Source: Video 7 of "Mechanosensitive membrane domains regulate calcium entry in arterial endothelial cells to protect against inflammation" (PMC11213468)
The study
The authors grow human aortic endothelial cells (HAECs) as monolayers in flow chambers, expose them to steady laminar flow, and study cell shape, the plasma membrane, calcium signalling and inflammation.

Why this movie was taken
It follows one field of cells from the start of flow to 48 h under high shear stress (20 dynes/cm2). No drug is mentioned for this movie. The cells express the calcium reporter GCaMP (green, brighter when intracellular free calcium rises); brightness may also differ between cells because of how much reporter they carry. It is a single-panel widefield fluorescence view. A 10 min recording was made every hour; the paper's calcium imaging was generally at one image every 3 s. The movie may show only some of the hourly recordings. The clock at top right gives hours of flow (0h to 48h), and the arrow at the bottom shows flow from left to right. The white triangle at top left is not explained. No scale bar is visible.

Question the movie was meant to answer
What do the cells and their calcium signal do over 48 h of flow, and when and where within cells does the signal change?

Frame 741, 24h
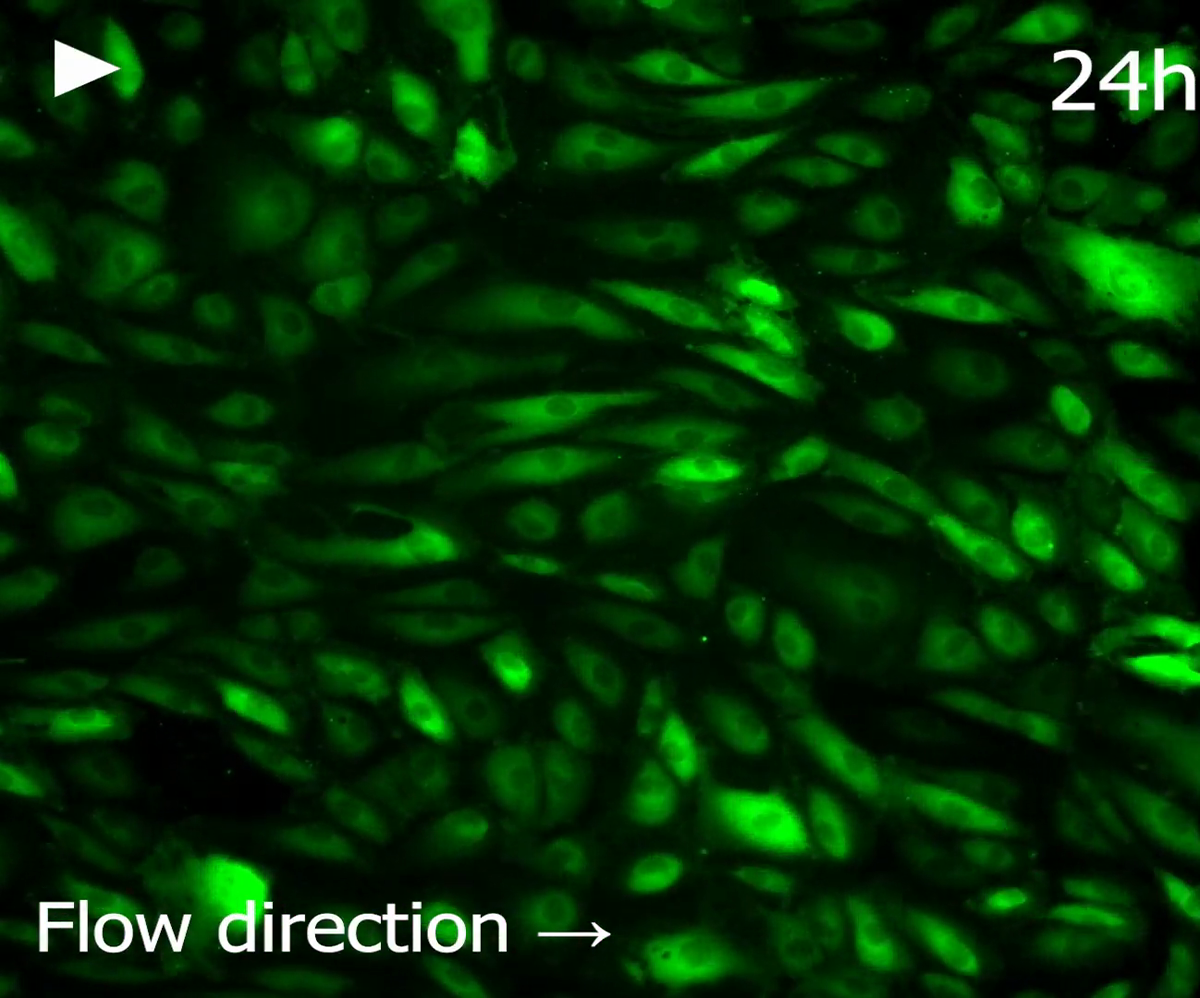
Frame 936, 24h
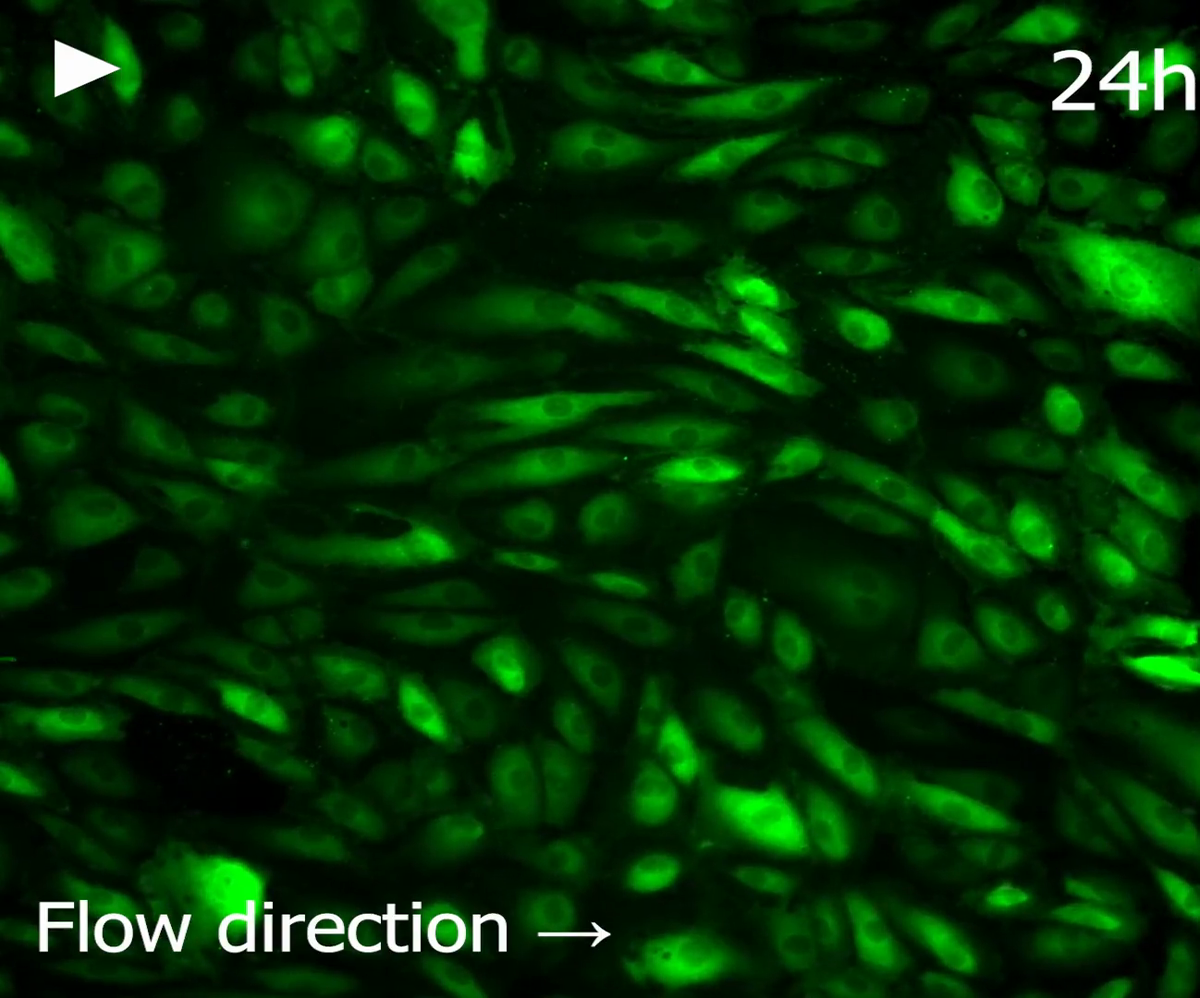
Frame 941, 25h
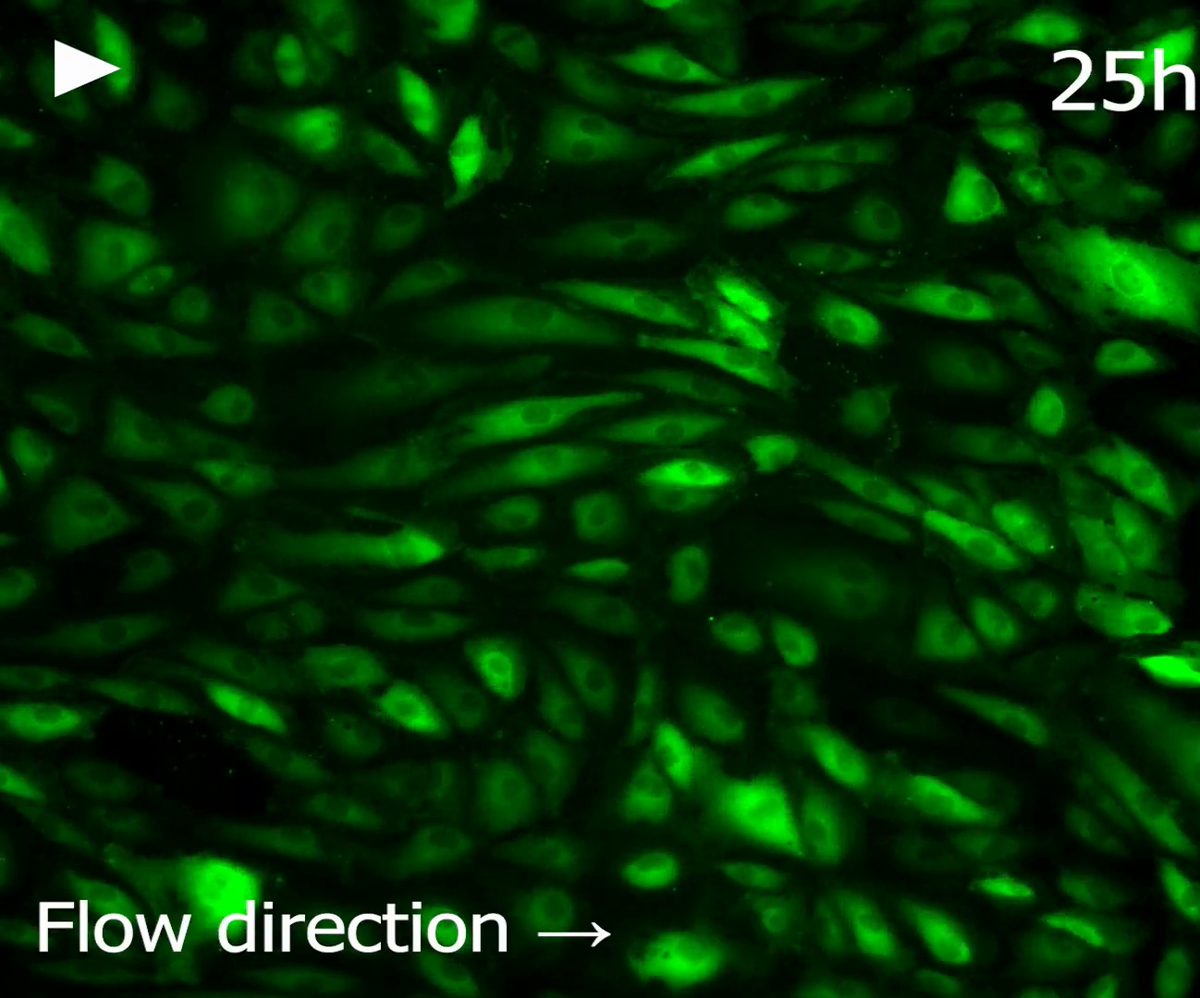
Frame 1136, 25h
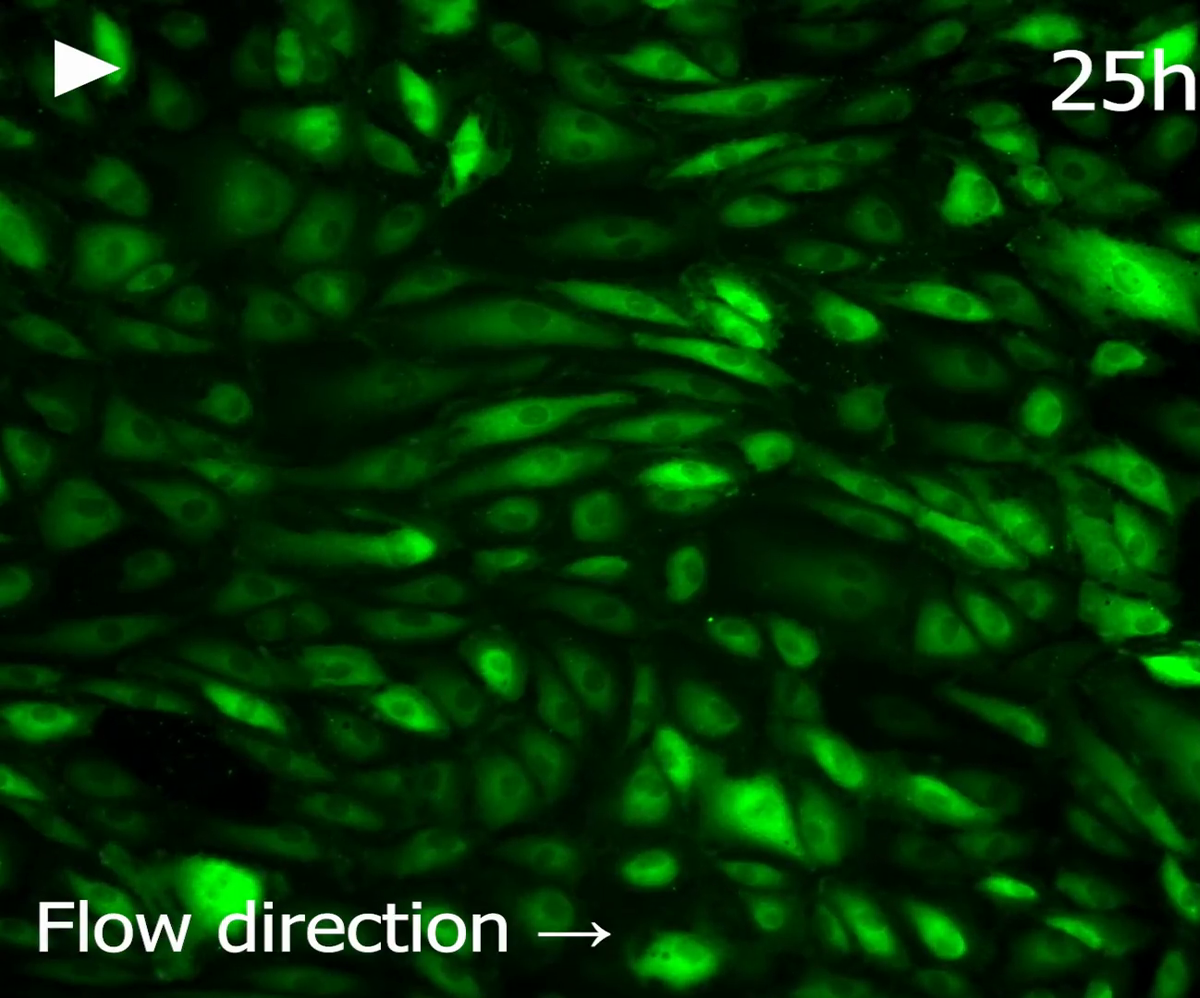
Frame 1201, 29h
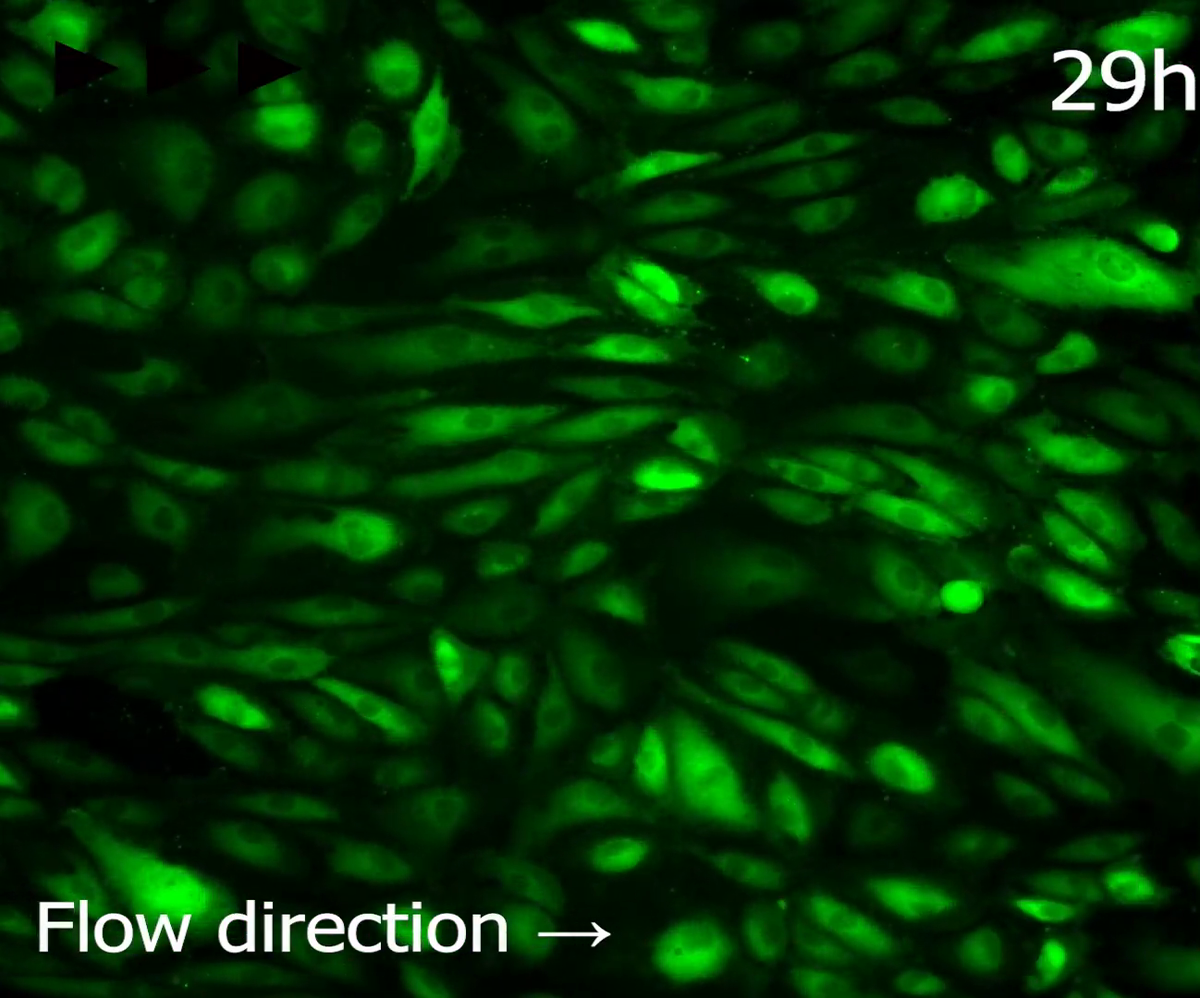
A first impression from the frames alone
Brief calcium flashes recur at the same downstream tip of aligned cells and become more frequent late. Seen: GCaMP rises locally by about one third to several fold, mostly fades within about 25 s, and recurs at the same tip without shape change. Few sites flash at 24-25h, but about seven or eight per 10 min recording at 46-48h. Where the owner can be traced, the site is downstream. Inference: a stable signalling domain may be built at the rear as cells polarise, so flow adaptation would leave frequent subcellular signalling instead of silence. Established: shear opens Piezo1, P2X4 and TRPV4, but this movie cannot identify the channel.

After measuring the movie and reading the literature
Calcium flashes recur at aligned cells' downstream tips
After two days of strong flow, stretched artery-lining cells in this movie show brief repeated calcium flashes, more often at the downstream than the upstream end and rarer at one day, which is the source paper's own result.

What failed or could not be tested comes first. Scored on randomly mirrored crops, only 9 of 21 late sites had a clear owner: 6 downstream, 3 upstream, a lean too small to prove polarity alone. The late rise is not confirmed in the second 48h movie, whose lens-free areas gave 1 and 3 events at 47h. The channel and the need for flow cannot be read from this movie.

Arterial endothelial cells stretch along strong flow over two days. The first reader saw brief calcium flashes returning to the same downstream tips, more often late than at one day, and inferred a signalling domain at the rear.

The flashes are real. A position-blind detector found 2 and 7 events at 24 and 25h, and 26, 23 and 16 at 46, 47 and 48h; 16 of 37 late recording-sites fired more than once. They are local rises inside cell processes, mostly one 12 s sample long. The same detector run on dips gave none, and artificial flashes were recovered 38 to 40 times of 40, in the five recordings tested. Blur or sensitivity therefore does not explain the low at one day.

'More frequent late' depends on the baseline. The 0 and 1h recordings hold 25 and 27 events, as many as late, though some at 0h are debris or whole-cell. The other long movie is also busy at 0-7h and nearly silent at 21-25h, with a few false dips early.

In a sharper high-flow movie, 78 events fell at 30 sites, 18 recurrent, mostly right-hand tips by eye (not blind, not tallied, no arrow); a low-flow movie gave 5 events and no repeats. That is one movie of each.

The source paper reports the finding. It says downstream-end activity was sustained only once alignment was complete, cites this movie, and plots 3h against 48h for about 370 cells each. It shows repeated spikes at one downstream end, with over 70% of active cells restricted there, and loss when flow stops. Its drug tests, which I read but did not remeasure, support TRPV4 at caveolin-1-rich membrane and not PIEZO1. The inference is supported by those experiments.

What is left is a possible lull at 21-25h: busy-then-quiet in 2 of 2 long movies, restart in 1 of 2. The paper's 'sporadic' partly covers it for one cell. Counting every hourly recording in the three replicates would settle it. The recurring downstream flash is the paper's headline, so interest is low.

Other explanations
1. Artefact (debris, focus, compression): present, especially at 0h, but late events are diffuse and return to one place; dips gave 0 events and injected flashes were recovered equally in the recordings tested. In V8 dips did occur (3 and 2 at 3h and 7h v 15 and 18 rises; 2 v 19 in the 0h lower right), so early counts carry some false events. About 0.03 for the core finding.
2. Elongation alone, without flow: the paper's text says line-patterned static cells did not oscillate; V11 and Fig 4 not opened. About 0.03.
3. Thin tips only make equal entry more visible: predicts equal upstream tips. The paper's 23-36% upstream v 71-81% downstream speaks against it as sole cause; my 3 of 9 upstream sites allow a contribution. About 0.1.
4. The late rise is chance in one field or accumulates with imaging: three recordings agree but are of the same field, and V8 does not confirm it. About 0.2 for the exact time course.
5. PIEZO1 as channel: GsMTx-4 had no effect in the paper. Low.

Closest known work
PMC11213468 (source; the only paper opened): same movie, same claim, same inference. Left as new: only a count of the 21-25h low.
Abstracts seen only: PMC6297820 (shear releases ATP in caveolae and triggers Ca2+ influx; same caveolar link, other receptor, acute). PMC7948745 (Piezo1 upstream of TRPV4 under shear; no tip flashes in the abstract). PMC12877406 (laminar flow polarises Notch1 to downstream membrane microdomains; not calcium). PMC5696341 (NOTCH1 localises downstream of flow; its loss changes calcium genes).
Older reports of Ca2+ waves starting at caveolin-rich or trailing edges are a lead from memory; searches did not return them.

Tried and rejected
V8 47h whole-field count (24 events) rejected as evidence of a late rise, since the lens enlarges cells there. Early counts not used for polarity (owner seldom traceable). A check lost its printed output and was repeated; a check gave none and was repeated smaller. Drifting surface puncta excluded. V10 is one small colour-mapped cell, V1 only viewed; neither measured. Counting upstream against downstream tips blind in V5, and a static 48h control, would be the next tests; neither was run.

